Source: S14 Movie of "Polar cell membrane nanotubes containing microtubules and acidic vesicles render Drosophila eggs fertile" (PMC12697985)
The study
The micropyle is the small opening in the fly eggshell through which sperm enter. Two polar cells, at the centre of the border cell cluster, send out a thin protrusion late in oogenesis, towards the oocyte and the developing micropyle. The authors use fly genetics, fixed staining and live imaging of egg chambers in culture to study how the protrusion forms and what it does.

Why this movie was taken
It is part of the live imaging of a lysosomal marker in polar cells, here in a late stage 13 egg chamber with no knockdown or drug. Genotype upd-Gal4; UAS-LAMP1-GFP; UAS-mCD8-mRFP; the driver is polar cell-specific. Green is LAMP1-GFP (lysosomes), red is mCD8-mRFP (polar cell membrane, including the protrusion); overlap looks yellow to orange. One panel: fluorescence over greyscale DIC. Confocal, 100x; methods give 1.5 min between images and about 1 h per movie. No clock is printed. Scale bar 20 µm.

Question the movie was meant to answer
Where is the LAMP1-GFP signal in the polar cells and their protrusion, and does its position change over time?

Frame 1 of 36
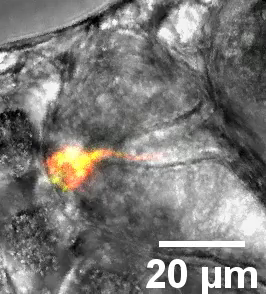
The two polar cells, specialised follicle cells carried at the centre of the border cell cluster, sit at the anterior of the oocyte where surrounding follicle cells secrete the eggshell and build the micropyle. Earlier work describes cytoplasmic projections from this cluster that mould the micropylar canal and are then withdrawn, leaving the shell to hold the pore open (PMC5067561). The protrusion here probably does that job, so it must eventually leave or be dismantled for sperm to pass. Lysosomes could serve this by degrading membrane and contents locally, or could be part of the polar cells' own late breakdown; this movie asks where they are and whether they move.

In this late stage 13 chamber the protrusion is still present: mCD8-mRFP traces it for roughly 15 µm from the cell bodies into the pale, tapering structure, probably the forming micropyle, that leads to the oocyte side. LAMP1-GFP is concentrated in the cell bodies, sparing a patch that may be a nucleus, and fills the protrusion's thick base. It then continues as a weakening streak along most of the thin process and fades about 4 µm short of the tip, which carries almost only membrane marker. Lysosomes are therefore weighted toward the proximal end but not confined to it. The dark granular masses behind the polar cells are probably nurse cell remnants. One frame cannot show direction of transport.

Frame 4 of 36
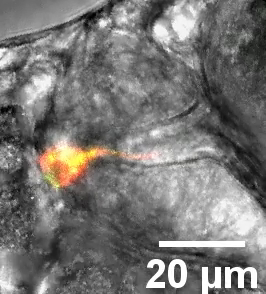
The polar cells hold their protrusion steady over these roughly 4.5 minutes, with no sign of retraction or breakup. The mCD8-mRFP-marked process keeps its length and its place in the pale micropylar structure; cell bodies and surrounding tissue shift together by about 1 µm, so this is movement of the whole chamber rather than cell migration.

The lysosomal pool also stays put. LAMP1-GFP remains strongest on the side of the cell bodies facing the protrusion and in its thick base, and no discrete packet can be followed inward or outward. A small LAMP1-rich patch at the rear edge persists but looks fainter, while the LAMP1-poor area beside it stands out more, which fits a nucleus with lysosomes packed around it. A slight focus change could cause both. Any net lysosome transport is therefore probably slower than this interval, or balanced in both directions.

The probable nurse cell remnants behind them change position and outline more than the polar cells do, perhaps through tissue settling or a focal shift.

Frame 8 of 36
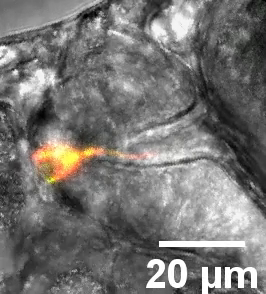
The polar cells are carried along with the shifting chamber over these 6 minutes while their protrusion stays intact. The cell bodies move about 1.3 µm, half rearward and half sideways, and the micropyle itself moves rearward by about 0.7 µm, so little of the shift can be a pull out of the micropyle. The mCD8-mRFP-marked tip moves only about 0.4 µm. Settling of the tissue explains this better than retraction.

Inside the cell bodies, LAMP1-GFP is regrouping. The diffuse rear crescent gathers into a compact spot, so its earlier fading was not a lasting loss. The signal at the protrusion's root becomes denser, perhaps lysosomes clustering or fusing, and a bead at the neck begins to stand apart from it. The round area low in both markers is now clearer, fitting a nucleus, though a large vacuole is possible. The sharper micropyle walls suggest some focus drift, which could contribute.

Along the thin process the faint outer limit of LAMP1 slips from about 4.5 to about 5.5 µm short of the tip. That is close to what can be resolved, but it is an inward change, not an advance.

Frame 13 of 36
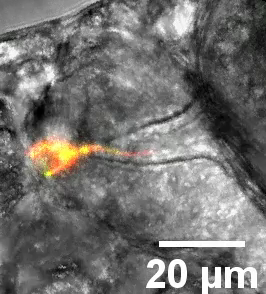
The polar cells lose LAMP1-GFP from the far part of the protrusion over these 7.5 minutes, while the protrusion itself stays lodged in the micropyle. The outer limit of the LAMP1 streak draws back from about 5.5 to about 7.5 µm short of the tip. In the stretch 4 to 7 µm behind the tip, LAMP1 falls by more than half while mCD8-mRFP keeps its strength, so the process has not simply left the focal plane. Lysosomes may be moving back toward the cell bodies, or the few out there may be lost locally; the signal is too faint to follow single ones.

Nearer the cell bodies, the pool is clumped and still. The neck bead remains set off from the root mass, about 4.5 µm away, and keeps that distance, so it may be clustered lysosomes held there. The rear spot grows brighter and more compact, and the neighbouring region low in both markers stays open.

The cell bodies drift sideways by just over 1 µm and slightly rearward. Tip and micropyle move sideways by about 0.5 µm, so the tissue is probably settling or tilting around a fixed process, and retraction is unlikely.

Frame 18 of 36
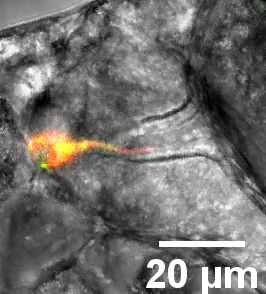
The polar cells draw the outer end of their LAMP1-GFP streak inward over these 7.5 minutes, while the protrusion keeps its place. The weak concentration at the streak's far end moves about 1.5 µm toward the cell bodies, most of it in the last 4.5 minutes, at roughly 0.3 µm per minute. It closes on the neck bead, from about 7 to just under 6 µm away, and falls farther behind the steady mCD8-mRFP-marked tip. This is the first clear LAMP1 movement along the process, and it runs backward. Slow retrograde transport would do it, and so would exchange between neighbouring small clusters; a focus change is less likely because the membrane marker stays continuous.

The neck bead is sharpest midway but stays distinct at a nearly constant distance from the root mass, so it is a lasting cluster. The rear spot persists, with faint LAMP1 beside it.

The cell bodies shift sideways by about 1.5 µm, and the tip and micropyle wall by just under 1 µm, so the surrounding tissue is probably carrying the cells along. The remnants beside them change outline too, with sharper borders, which fits settling plus some focal drift.

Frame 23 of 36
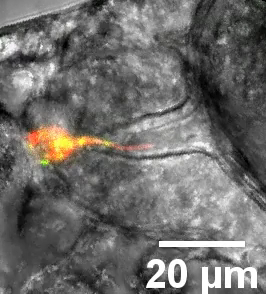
The polar cells condense the retreating end of their LAMP1-GFP streak into a separate focus along the proximal protrusion. Over the first 3 minutes the broad swelling at the streak's far end tightens and edges inward by about another 0.5 µm; then it stops, nearly 6 µm beyond the neck bead, and brightens. The stretch between the two becomes relatively richer in mCD8-mRFP. Both foci then keep nearly the same distance from the cell bodies, so they are probably held lysosomes or small clusters, although a slight focus change could also sharpen them. Only faint LAMP1 trails beyond the new focus, and the last 8 to 9 µm of the process is almost all membrane marker.

In the cell bodies, LAMP1 weakens at the rear corner, leaving mostly membrane signal, while the main mass at the protrusion's root and the separate rear spot persist. The spot itself loses membrane marker by the end but keeps its LAMP1. This may be local redistribution or focal drift.

The protrusion does not retract: cells, tip and micropyle wall shift sideways together by roughly 1 µm or less.

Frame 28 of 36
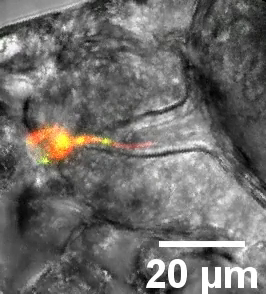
The polar cells keep lysosomal material parked along the proximal protrusion: the small LAMP1-GFP focus beyond the neck bead brightens by more than half over these 7.5 minutes without advancing. It stays about 10 µm from the main mass at the protrusion's root and about 6 µm from the neck bead. The neck bead does not brighten with it, so a general gain in focus is not the whole explanation. Lysosomes are probably collecting at a fixed site, perhaps where the process narrows. The gain is larger than the faint signal lost earlier from the distal process, so some of it probably came from the cell-body side. The tip beyond remains mostly membrane marker.

In the cell bodies, the rear region low in both markers stays open, bordered by a thin rim, and the rear LAMP1 spot persists on that rim. Its steady position favours a lasting compartment, a nucleus or large vacuole; local breakdown of the cell is possible but not shown. Around the root mass, mCD8-mRFP becomes denser too, so both markers are gathering at the protrusion's base.

The protrusion still does not retract: cells, tip and micropyle wall shift sideways together by about 0.5 µm.

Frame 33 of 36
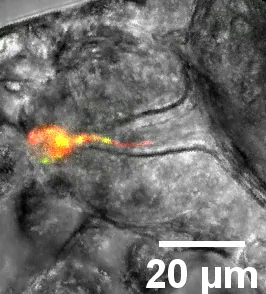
The polar cells keep their lysosomal material in three fixed places over these 7.5 minutes: the mass at the protrusion's root, the neck bead and the more distant focus. Spacing between the neck bead and the distant focus changes by less than about 0.5 µm. The distant focus has now lasted at least 15 minutes without advancing and has stopped brightening overall, so probably it is a cluster held in place, perhaps by tethering or a narrow passage, rather than a lysosome caught in transit. Small vesicles shuttling between images would still be missed.

Beyond that focus, mCD8-mRFP still traces a thin, continuous process with little LAMP1. Its tip has not moved measurably, so there is no retraction.

In the cell bodies, the rear LAMP1 spot dims and recovers, which fits focal drift. The low-signal region beside it widens as both markers thin there, while both stay dense in the root mass. A nucleus turning more fully into the plane would look like this, and so would slow clearing of the rear cytoplasm. The probable nurse cell remnants alongside change more, losing most of a dark border next to the polar cells by the last frame; clearance or a focus shift could explain this.

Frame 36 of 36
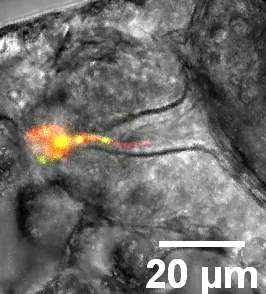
The polar cells end the movie with their protrusion intact and LAMP1-GFP still parked in the same three places. Over these 4.5 minutes the root mass and neck bead are a little more sharply set off, and the spacing of bead and distant focus is unchanged within about 0.3 µm. That focus has now stayed in place for at least 20 minutes, which supports a held cluster, although rapid shuttling remains untested. The mCD8-mRFP-marked tip holds still until the final image, where it looks about 0.5 µm shorter; one frame is too little to call retraction.

In the cell bodies, the rear low-signal region widens further, with the LAMP1 spot on its rim. This continues a slow trend toward markers gathered at the root and a pale rear, which could be a nucleus coming into plane or early clearing of the cytoplasm. The neighbouring remnants shift their borders by a micron or two, probably settling.

Over about 52 minutes, then, LAMP1 drew back from the distal protrusion, from about 4 to about 9 µm short of the tip, and condensed into discrete foci, while the membrane process stayed. Lysosomal material left the far end before any visible dismantling of the protrusion; whether it does any dismantling is not shown here.

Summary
The two polar cells send a thin protrusion into the developing micropyle, probably keeping the sperm channel open while eggshell forms around it. They held this protrusion throughout the 52.5 minutes. The cell bodies shifted about 7 µm, the micropyle about 4 µm and the mCD8-mRFP-marked tip about 3 µm, so the cells swung with settling tissue around a nearly fixed tip. The process from neck to tip did not shorten; it measured about 2 µm longer by the end.

The lysosomal marker LAMP1-GFP drew back from the distal protrusion and became clustered. At 0 minutes it filled much of the cell bodies and ran along the process to about 4 µm from the tip. Between about 10 and 25 minutes the faint outer part disappeared and the streak's end moved inward, leaving the last 8 µm mostly membrane marker. A neck bead separated from the root mass by about 10 minutes and stayed. From about 28 minutes a more distant focus stood where the retreating end had stopped, then brightened until about 42 minutes. A rear region low in both markers, probably a nucleus or vacuole, slowly widened.

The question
LAMP1-GFP lies in the polar cell bodies, at the protrusion's root and along its proximal part, with little in the tip. Its position does change. Its outer limit retreats from about 4 µm to about 9 µm short of the tip (frames 1 to 36; most of it in frames 6 to 20), and about 3 µm of this is a real approach to the neck bead. Between frames 13 and 20 the outer concentration moves inward by about 2 µm. It then parks: the neck bead lies about 4 µm from the root mass and the distant focus about 6 µm beyond that (frames 20 to 36). The movie answers the location clearly and the direction fairly well: net movement along the process is inward, then stops. In another chamber of this study, at early stage 13, LAMP1 runs to the visible end of the protrusion, which fits withdrawal with age, though it is one chamber. Imaging every 1.5 minutes in one apparent plane could miss fast or out-of-plane vesicles.

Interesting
1. The polar cells clear LAMP1-GFP from the distal process while its membrane stays. In the stretch 4 to 7 µm behind the tip LAMP1 falls by more than half between frames 8 and 13 while mCD8-mRFP is steady. I am fairly sure of the loss, less sure that it is retrograde transport rather than local loss. Faster z-stacks with a microtubule marker and microtubule disruption would test it.

2. The distant focus gathers more LAMP1 than the distal process lost: signal beyond the neck bead roughly doubles while the total hardly changes. Supply from the cell bodies meeting a block where the process narrows would explain this, but that is a guess. Photobleaching the focus and watching from which side it refills would test it.

3. Both markers thin at the rear of the cell bodies and thicken at the root, and the cell-body outline shrinks by just under a tenth. This could be early shrinkage or polarised clearing before cell death. My confidence is low, because a turning nucleus or focus drift could mimic it. Volume measurements, a caspase reporter and longer imaging into stage 14 would test it.

